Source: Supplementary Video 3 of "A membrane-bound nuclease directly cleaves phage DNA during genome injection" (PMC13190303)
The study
The authors examine SNIPE, an anti-phage defence protein of Escherichia coli with a predicted transmembrane segment and nuclease domain, and ask how and at what stage it acts on phage λ.

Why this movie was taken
Here the phage genome is already inside the cell. The cells are E. coli lysogens carrying a λparS prophage with the heat-sensitive cI857 repressor, plus a plasmid that is empty (top row, "Empty vector") or expresses SNIPE (bottom row). They were grown at 30 °C, held at 42 °C for 5 min to induce the prophage, then placed on an LB agarose pad at 37 °C. CFP-ParB binds parS sites on the λ genome, so bright CFP spots report phage DNA. Columns: phase contrast, CFP (grey), merge (CFP in cyan). One frame every 5 min, 31 frames, printed clock 0 to 150 min. Scale bar 3 µm.

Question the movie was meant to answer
After prophage induction, how do the CFP-ParB signal and the cells change over time, and does SNIPE make any difference?

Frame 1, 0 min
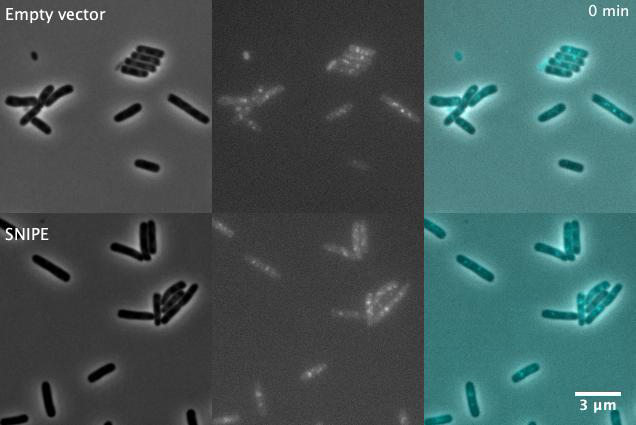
Each of these E. coli cells carries λ as a prophage in its own chromosome, where CI repressor normally keeps the lytic promoters pL and pR shut. The cI857 repressor loses function at 42 °C, so the heat pulse should release early transcription. In wild-type λ induction, Int and Xis then excise the genome, O and P replicate it with host machinery, and Q switches on the late genes for heads, tails and lysis. CFP-ParB loads onto parS and gathers around it, so foci mark λ DNA, whether integrated or excised, but not whether it is being transcribed or packaged.

Because the genome is already inside, induction bypasses adsorption and DNA injection. If SNIPE attacks λ DNA anywhere in the cell, foci should fail to multiply and the cells might survive; if it acts only during entry, both strains should go through the lytic cycle alike.

At the start, both strains are intact, phase-dark rods with several discrete foci along the cell length over a diffuse pool of CFP-ParB, though brightness varies between cells. The foci probably reflect prophage copies on replicating chromosomes, perhaps with some early λ replication. SNIPE cells have foci too, so SNIPE has not eliminated resident λ DNA. No lysis is evident yet.

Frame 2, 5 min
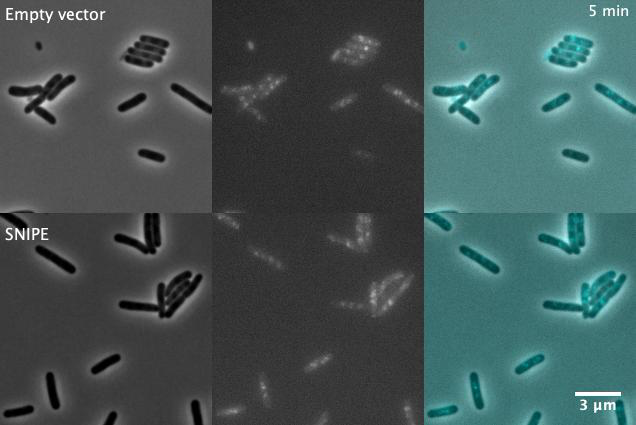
Both strains are still in the quiet early part of induction: the cells keep growing and none has lysed. Isolated rods in each row look slightly longer, by roughly 5 to 10%, about what a few minutes of growth at 37 °C would add, so neither the heat pulse nor any early λ transcription has stopped cell growth.

CFP-ParB still gathers into several foci per cell with and without SNIPE. Some foci have shifted or changed in brightness, but the differences are no larger than DNA movement and focus would produce, so there is no clear rise in λ copy number. If induction worked, cells are probably making early proteins such as N, O and P and beginning excision, none of which this reporter can show directly. SNIPE cells have not lost their foci, which argues against rapid, wholesale destruction of resident λ DNA, but it is too early to say whether SNIPE limits replication.

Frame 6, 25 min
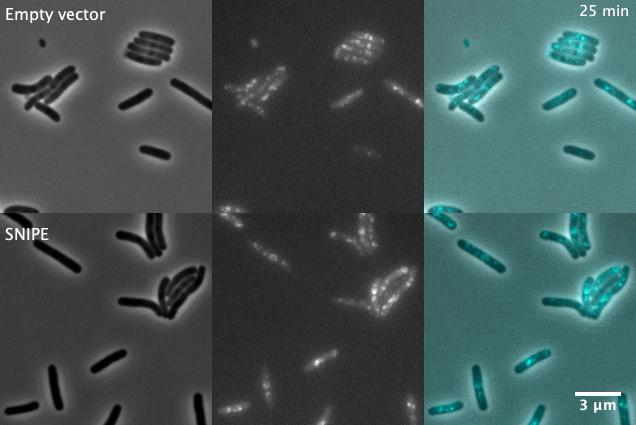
Λ DNA is probably now replicating in both strains. CFP-ParB foci change little until about 15 min, then become brighter and more distinct by 25 min in many cells, including the packed empty-vector groups and the clustered SNIPE cells. One isolated SNIPE rod develops an especially strong focus. If O and P have begun copying excised genomes, neighbouring parS copies would recruit more ParB into unresolved clusters, so foci would brighten before they could be counted separately. Yet total CFP per isolated rod also rises 1.4- to 2-fold in these 20 min, more than the cells grow, and the diffuse pool rises with it. The cells must therefore be making more CFP-ParB, and focus brightness alone does not give copy number. The faint empty-vector rod stays dim.

SNIPE neither removes the foci nor delays their brightening, which weakens the idea that it destroys λ DNA anywhere in the cell.

Isolated rods in both rows lengthen by about 15–27% in 20 min, slow for E. coli on LB at 37 °C, without clear division. Early λ functions, including the FtsZ inhibitor Kil, may contribute. No cell has lysed.

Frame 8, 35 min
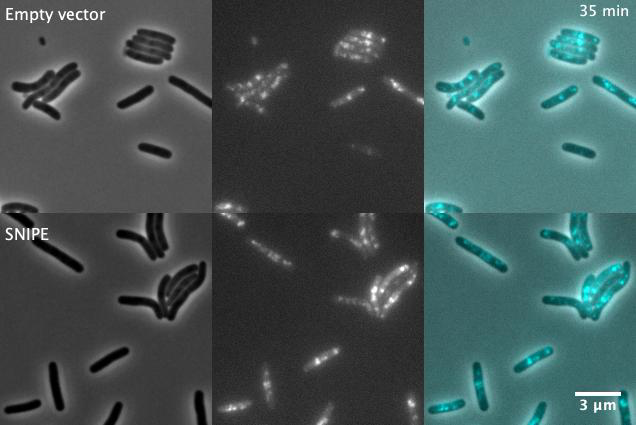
Λ DNA probably goes on replicating with and without SNIPE, and the gain still shows mainly as brighter CFP-ParB clusters. In the packed empty-vector groups several foci now stand out strongly, and the isolated rod beside the stack, mostly diffuse at 25 min, has distinct foci near mid-cell and at one pole. The clustered SNIPE cells brighten too, while the isolated SNIPE rod that had one dominant focus now shows several along its length. That fits λ copies multiplying and spreading apart, though DNA movement or a focus shift could redistribute signal in a single cell. Total CFP rises by roughly 10–25% in empty-vector cells and 30–40% in SNIPE cells, so SNIPE still shows no sign of clearing this DNA.

The faint empty-vector rod stays dim, perhaps because it makes little CFP-ParB, so its λ state cannot be judged.

Isolated rods lengthen by 6–9% in 10 min, without clear division. Both strains remain slow-growing and intact, so late proteins, if being made, have not yet breached the envelope.

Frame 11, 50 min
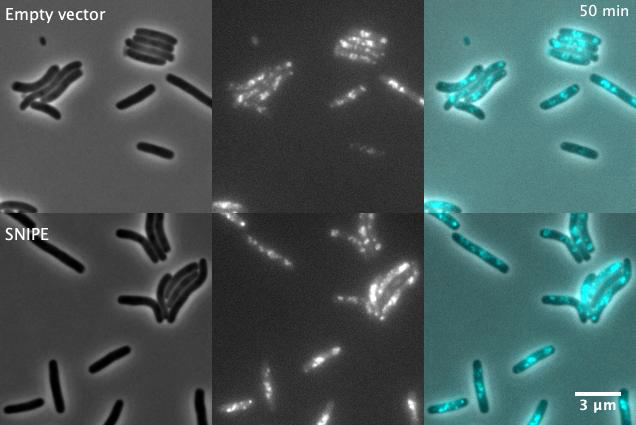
Λ DNA probably goes on accumulating in both strains. In the packed empty-vector groups, CFP-ParB foci brighten steadily and begin to merge into larger patches. The clustered SNIPE cells do the same, with bright patches along much of each cell. Patches like these would form if O- and P-driven replication crowds parS copies too close to resolve. Total CFP rises by about 30–40% in 15 min in packed and isolated cells alike, and the signal between foci rises too. New CFP-ParB must contribute, because redistribution would not raise the total: a tiny non-growing body in the empty-vector field, perhaps a minicell, has instead lost roughly two-fifths of its CFP since the start, as bleaching would do. Brightness cannot be read as copy number. The faint empty-vector rod is the better guide: its diffuse signal hardly changes while a few foci emerge, which suggests λ DNA accumulating where little reporter is made.

SNIPE still does not hold back the signal, even after prolonged exposure to this intracellular DNA.

Isolated rods lengthen by only about 5–11% without clear division, and none lyses. Wild-type λ lysogens often lyse about an hour after induction, so holin may not yet have triggered; this slow growth could delay it further.

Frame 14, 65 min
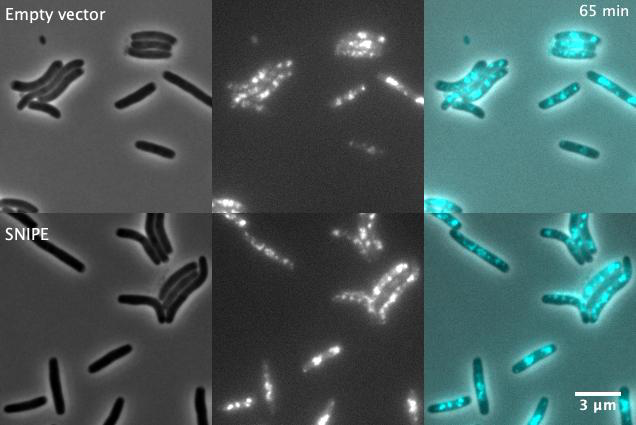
The lytic programme reaches its end in the first cells, with and without SNIPE. Between 60 and 65 min, one of the four stacked empty-vector rods disappears and its neighbours close up. In the same interval, a brightly labelled SNIPE rod in the cluster vanishes, leaving faint material where it lay. Both cells lose their phase-dark body and most of their CFP-ParB signal within one 5 min step, as expected if the envelope ruptures and the cytoplasm escapes. In wild-type λ, holin suddenly opens the inner membrane, endolysin then degrades the wall and spanins disrupt the outer membrane, so lysis is abrupt after a long quiet period.

Late gene expression has therefore probably succeeded despite SNIPE, which further favours a block limited to genome entry. One lysis per row is too few to compare timing, and lysis alone does not show that infectious phage were made. The surviving cells keep their bright foci and barely lengthen, so lysis is not synchronous.

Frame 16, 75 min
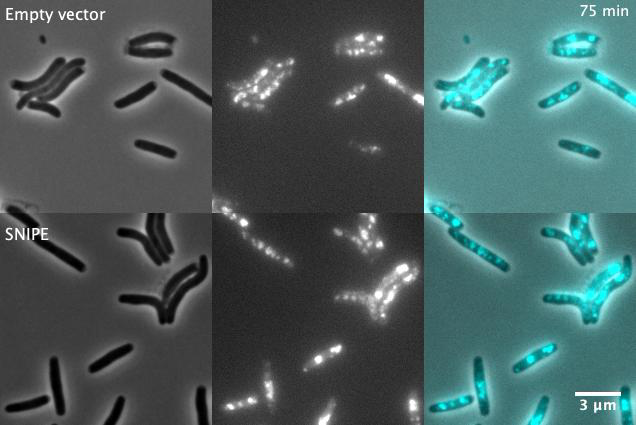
Lysis is now spreading cell by cell in both strains. The middle of the three stacked empty-vector rods bursts between 65 and 70 min, leaving a lens-shaped gap between its neighbours. Between 70 and 75 min the outer of two cells at the edge of the empty-vector field collapses to faint remnants, and in the SNIPE cluster a weakly labelled rod lying between two bright ones disappears, leaving a similar slit. Each loss fits within one 5 min step, as expected once holin triggers. That a dim cell lyses among the first shows that bright CFP-ParB is no measure of how far the lytic programme has gone.

SNIPE thus neither prevents lysis nor visibly delays it, although these few events cannot exclude a small difference. The losses are in close-packed cells, while isolated rods stay intact. Earlier induction or faster late expression could explain this, but the sample is too small to link it to crowding.

The isolated rods have lengthened by only about 5–14% since 50 min, but they have also widened by about a tenth since 35 min, so they still gain mass without dividing. Surviving cells of both strains keep their CFP-ParB foci, so λ DNA persists there.

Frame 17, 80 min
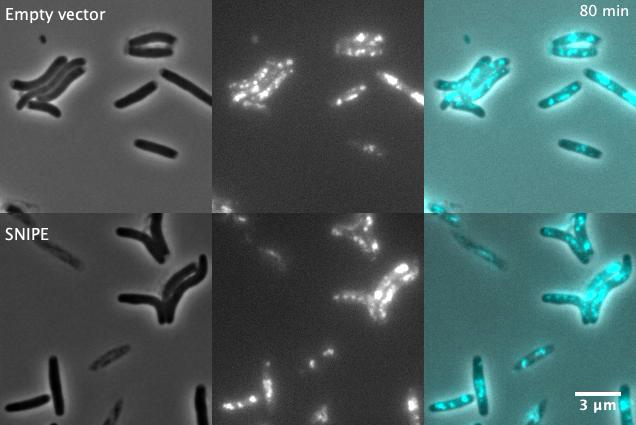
Lysis now takes the isolated SNIPE cells, so it needs no crowding, and the hint in the last note that it favours packed cells no longer holds. Within this one step five SNIPE cells go: the long rod, the rod touching its end, the shorter isolated rod, a rod at the lower edge and the middle rod of the upper cluster. The isolated ones turn pale and ragged in phase as dense cytoplasm escapes, yet they keep a rod outline. Rod-shaped ghosts are the usual first product of λ lysis, in which contents escape explosively, mostly from a pole (PMC10865782), so enough wall or envelope probably remains to hold the shape.

CFP-ParB falls sharply, but the shorter ghost retains two weak foci and the long one a faint patch. Free ParB probably leaks out faster than ParB bound to λ DNA trapped in the remnant.

No empty-vector cell is seen to lyse in this step. The run of SNIPE lyses is too small to show that SNIPE hastens lysis, but it strengthens the case that SNIPE does not block the lytic cycle once λ DNA is inside.

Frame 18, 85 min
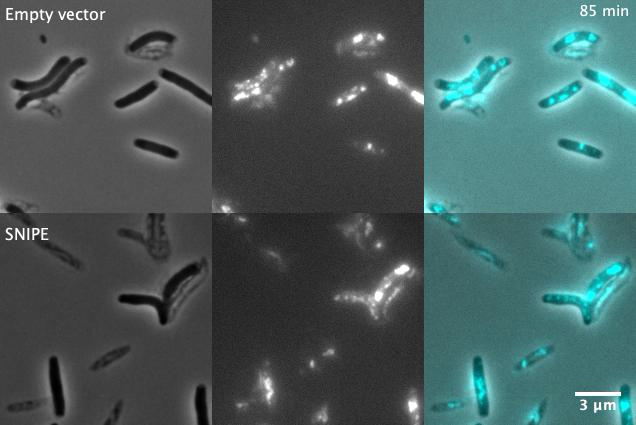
Lysis is now sweeping through both strains. In the empty-vector row, the lower of the last two stacked cells becomes a pale, wrinkled ghost while its curved partner stays dense, and the packed group loses its small outer cell and one long rod. In the SNIPE row, the remaining cells at the upper edge, the outer rod of the main cluster and one lower rod all lose their dense cytoplasm. Holin probably triggers independently in each cell, since touching neighbours can differ in fate.

Ghosts in both rows keep parts of their outline, so this is not peculiar to SNIPE. Broken strings of CFP-ParB signal remain in several, which supports ParB staying on trapped λ DNA while free protein escapes. The upright SNIPE rod is still phase-dark but its CFP turns brighter and hazier on the side where it touched the rod that has just lysed, so its neighbour probably spilled ParB or DNA against it.

With three empty-vector cells bursting too, the last interval's SNIPE run looks more like scatter in timing than a SNIPE effect.

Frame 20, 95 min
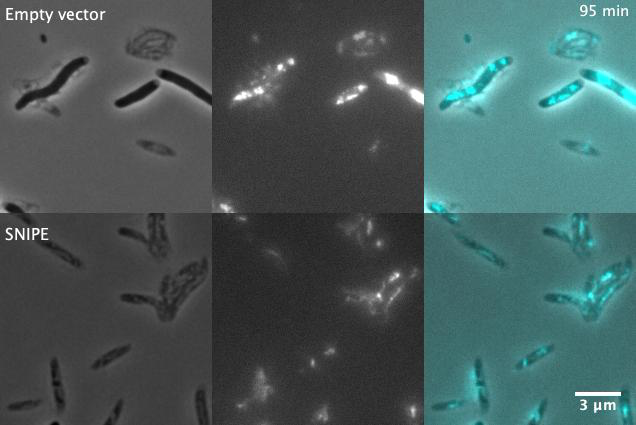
Lysis has now taken all but one of the SNIPE cells in view. The inner rod of the main cluster bursts by 90 min, then the bent rod, the upright rod and the rod near the corner of the lower edge lose their dense cytoplasm by 95 min. Only a cell whose pole just enters at the lower edge is still dense.

Empty-vector cells keep bursting too. One of the two packed long rods and the faint isolated rod go by 90 min, and the curved cell beside its ghost partner by 95 min. The faint rod had raised its total CFP more than five-fold by 85 min, with over a third of it gathered into a few foci, and its lysis suggests that it carried an induced prophage all along, so weak CFP-ParB did not mean a stalled lytic cycle.

Four empty-vector cells remain dense with strong foci. SNIPE clearly does not protect these lysogens; their somewhat earlier lysis could reflect scatter among few cells, so it does not establish that SNIPE speeds lysis.

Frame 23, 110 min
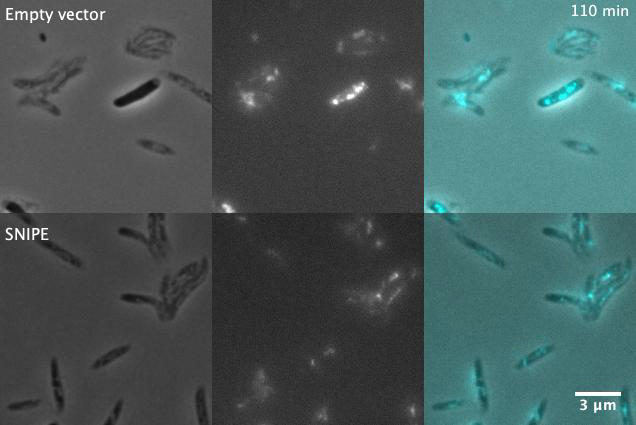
Lysis now takes two of the late empty-vector cells and, between 105 and 110 min, the last SNIPE cell, whose pole showed at the lower edge. The very bright long empty-vector rod goes between 95 and 100 min, and the bent rod of the packed group between 105 and 110 min. Each loses its dense cytoplasm within one step after staying intact, with bright CFP-ParB, up to the last frame before. Most of the signal then escapes, leaving small patches that are probably ParB on trapped λ DNA.

The short rod and a cell at the lower edge of the empty-vector field remain dense with strong foci. CI857 can regain repressor activity when cells are cooled, so uneven induction after a 5 min pulse may explain these delays; weaker late-promoter activity or slower growth also delays and scatters λ lysis in single lysogens (PMC3166277). The short rod is not idle: it is about a quarter wider than at 35 min, and one of its poles has turned pale.

SNIPE ghosts keep their outlines while their residual CFP dims, through ParB loss, DNA decay or bleaching. Both strains thus reach the same lytic end, which fits SNIPE being ineffective against λ DNA already inside.

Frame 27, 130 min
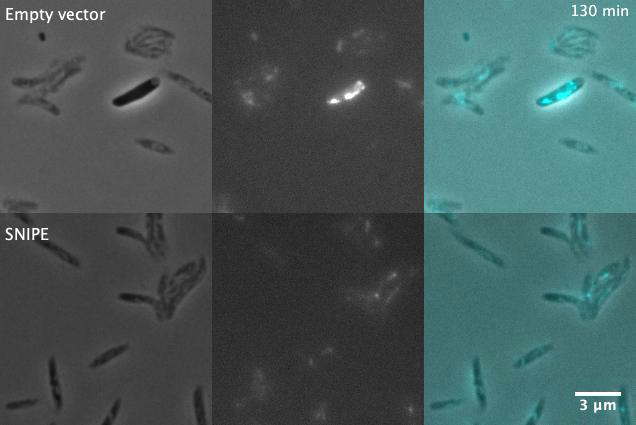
Lysis now leaves only one intact empty-vector rod in view. The lower-edge cell keeps its dense cytoplasm and bright CFP-ParB through 115 min, then by 120 min is a pale ghost with faint residual signal, so even a late cell ends with the same abrupt rupture.

The remaining short rod barely lengthens but goes on widening, by about a third since 35 min, and its foci merge into larger, very bright patches. λ DNA has probably accumulated there and is crowded beyond resolution, so its delay seems to lie in late gene expression or holin triggering rather than in replication, though new CFP-ParB adds to the brightness. One pole stays pale while the rest is dense, perhaps because cytoplasm has drawn back or an inclusion has formed. Holin rafts appear only about 100 s before rupture (PMC10865782), so this long-lasting pale pole is not lysis itself.

Ghosts of both strains keep their outlines as their CFP-ParB fades further. In the empty-vector row they lose roughly 40–50% in 20 min while the minicell-like body loses about a tenth or less, so bleaching alone does not explain it; ParB leaving, or the trapped DNA decaying, must contribute. It also happens without SNIPE, so it gives no sign of SNIPE nuclease activity.

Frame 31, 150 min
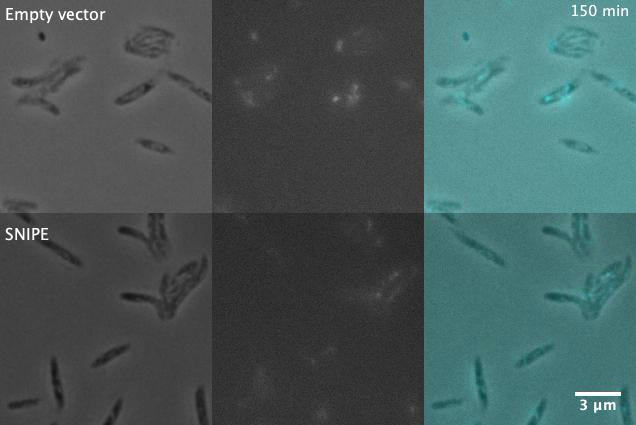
Lysis now claims the last intact empty-vector rod, so every rod in view has lysed, with or without SNIPE; only the tiny non-growing body, perhaps a minicell without a prophage, stays dense. The short rod loses its dense cytoplasm between 130 and 135 min. Most of its CFP-ParB escapes in that step, leaving a polar focus and a clustered patch that then fade to 150 min. The fast loss is probably free ParB, and the slow remainder ParB on λ DNA trapped in the ghost. This rupture supports the idea that the cell was delayed in late expression or holin triggering, not stalled. The older ghosts only dim.

SNIPE thus prevents neither the brightening of λ foci nor lysis once the genome starts inside the cell. That contrasts with the study's matching infection movie, in which SNIPE cells exposed to λparS show few CFP-ParB foci and fill the field by division, while cells with empty vector or the E414A version of SNIPE gain foci and mostly lyse. Together they fit a defence acting during DNA entry, perhaps at the membrane, given its predicted transmembrane segment. The present movie does not show entry, confirm that SNIPE was active in these particular cells, or measure phage yield.

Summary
In these lysogens, CI857 normally keeps λ silent in the E. coli chromosome. The heat pulse should inactivate it, allowing early transcription, excision, O- and P-driven replication, then late genes for heads, tails and lysis. From 0 to 15 min, cells of both strains grow slowly and CFP-ParB foci change little. By 25–35 min foci brighten and become more distinct, and by 50–75 min many form large patches. λ DNA has probably multiplied beyond what the foci can resolve, but total CFP per cell rises several-fold, so the cells also make more CFP-ParB. Cells lengthen without clear division, then mainly widen.

Lysis begins in both strains between 60 and 65 min. Each cell abruptly loses dense cytoplasm and most CFP-ParB, as expected when holin triggers and endolysin and spanins breach the envelope. All but one of the SNIPE cells in view have lysed by 95 min and the last by 110 min; empty-vector cells continue until 130–135 min. By 150 min only ghosts and one tiny non-growing body remain, many ghosts with rod outlines and fading residual CFP.

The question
SNIPE makes no evident protective difference once λ DNA is already inside. In both strains foci brighten (0 versus 35 and 75 min), lysis starts together, and every rod in view finally lyses (75, 95, 110 and 150 min). The median lysis time is about 90 min for 13 empty-vector cells and 85 min for 16 SNIPE cells, a difference well within the scatter, so SNIPE is not shown to speed lysis.

The movie clearly answers whether SNIPE stops the visible lytic cycle after induction: it does not. It only partly addresses when SNIPE acts. The companion infection movie supplies the contrast: when λparS infects from outside, SNIPE cells show few foci and keep dividing, while cells with empty vector or SNIPE E414A gain foci and mostly lyse. Together they fit a defence during genome entry, but entry is not shown here, SNIPE activity is not confirmed in these particular cells, and focus brightness is neither copy number nor phage yield.

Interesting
1. Fully visible isolated rods in both strains lengthen by about 50–70% by 75 min, more than half of it before 35 min, then widen by about a tenth while CFP keeps rising. λ may block division through Kil, which in other work also delays lysis by about 30% (PMC3961180), and divert host resources. I am confident of the slowing and widening, not the cause: heat or imaging could contribute. Test uninduced and prophage-free controls and a kil deletion, with an FtsZ reporter.

2. Empty-vector lysis spans about 70 min, whereas single wild-type lysogens induced for 15 min at 42 °C lysed at about 65 min with a spread of only 3 min; weakening the late promoter gave about 111 ± 18 min (PMC3166277). The short pulse may have left late expression weak and uneven, or let CI857 recover. The last empty-vector rod grows about a third wider and keeps one pale pole long before it bursts. The spread is clear, its cause unknown. Test late-promoter and holin reporters, hold cells at 42 °C longer, and time hundreds of cells of both strains.

3. Ghosts of both strains retain CFP-ParB patches that fade. In the empty-vector row they lose about 70–80% between 100 and 150 min, while a small intact body in the same field loses about a tenth, so bleaching alone is not the cause. The patches may mark unpackaged λ DNA trapped in envelope remnants that slowly releases ParB or decays, though trapped or aggregated ParB is possible. I am moderately sure that some DNA remains. Test DNA staining, DNase treatment, a parS-less prophage and labelled capsids.

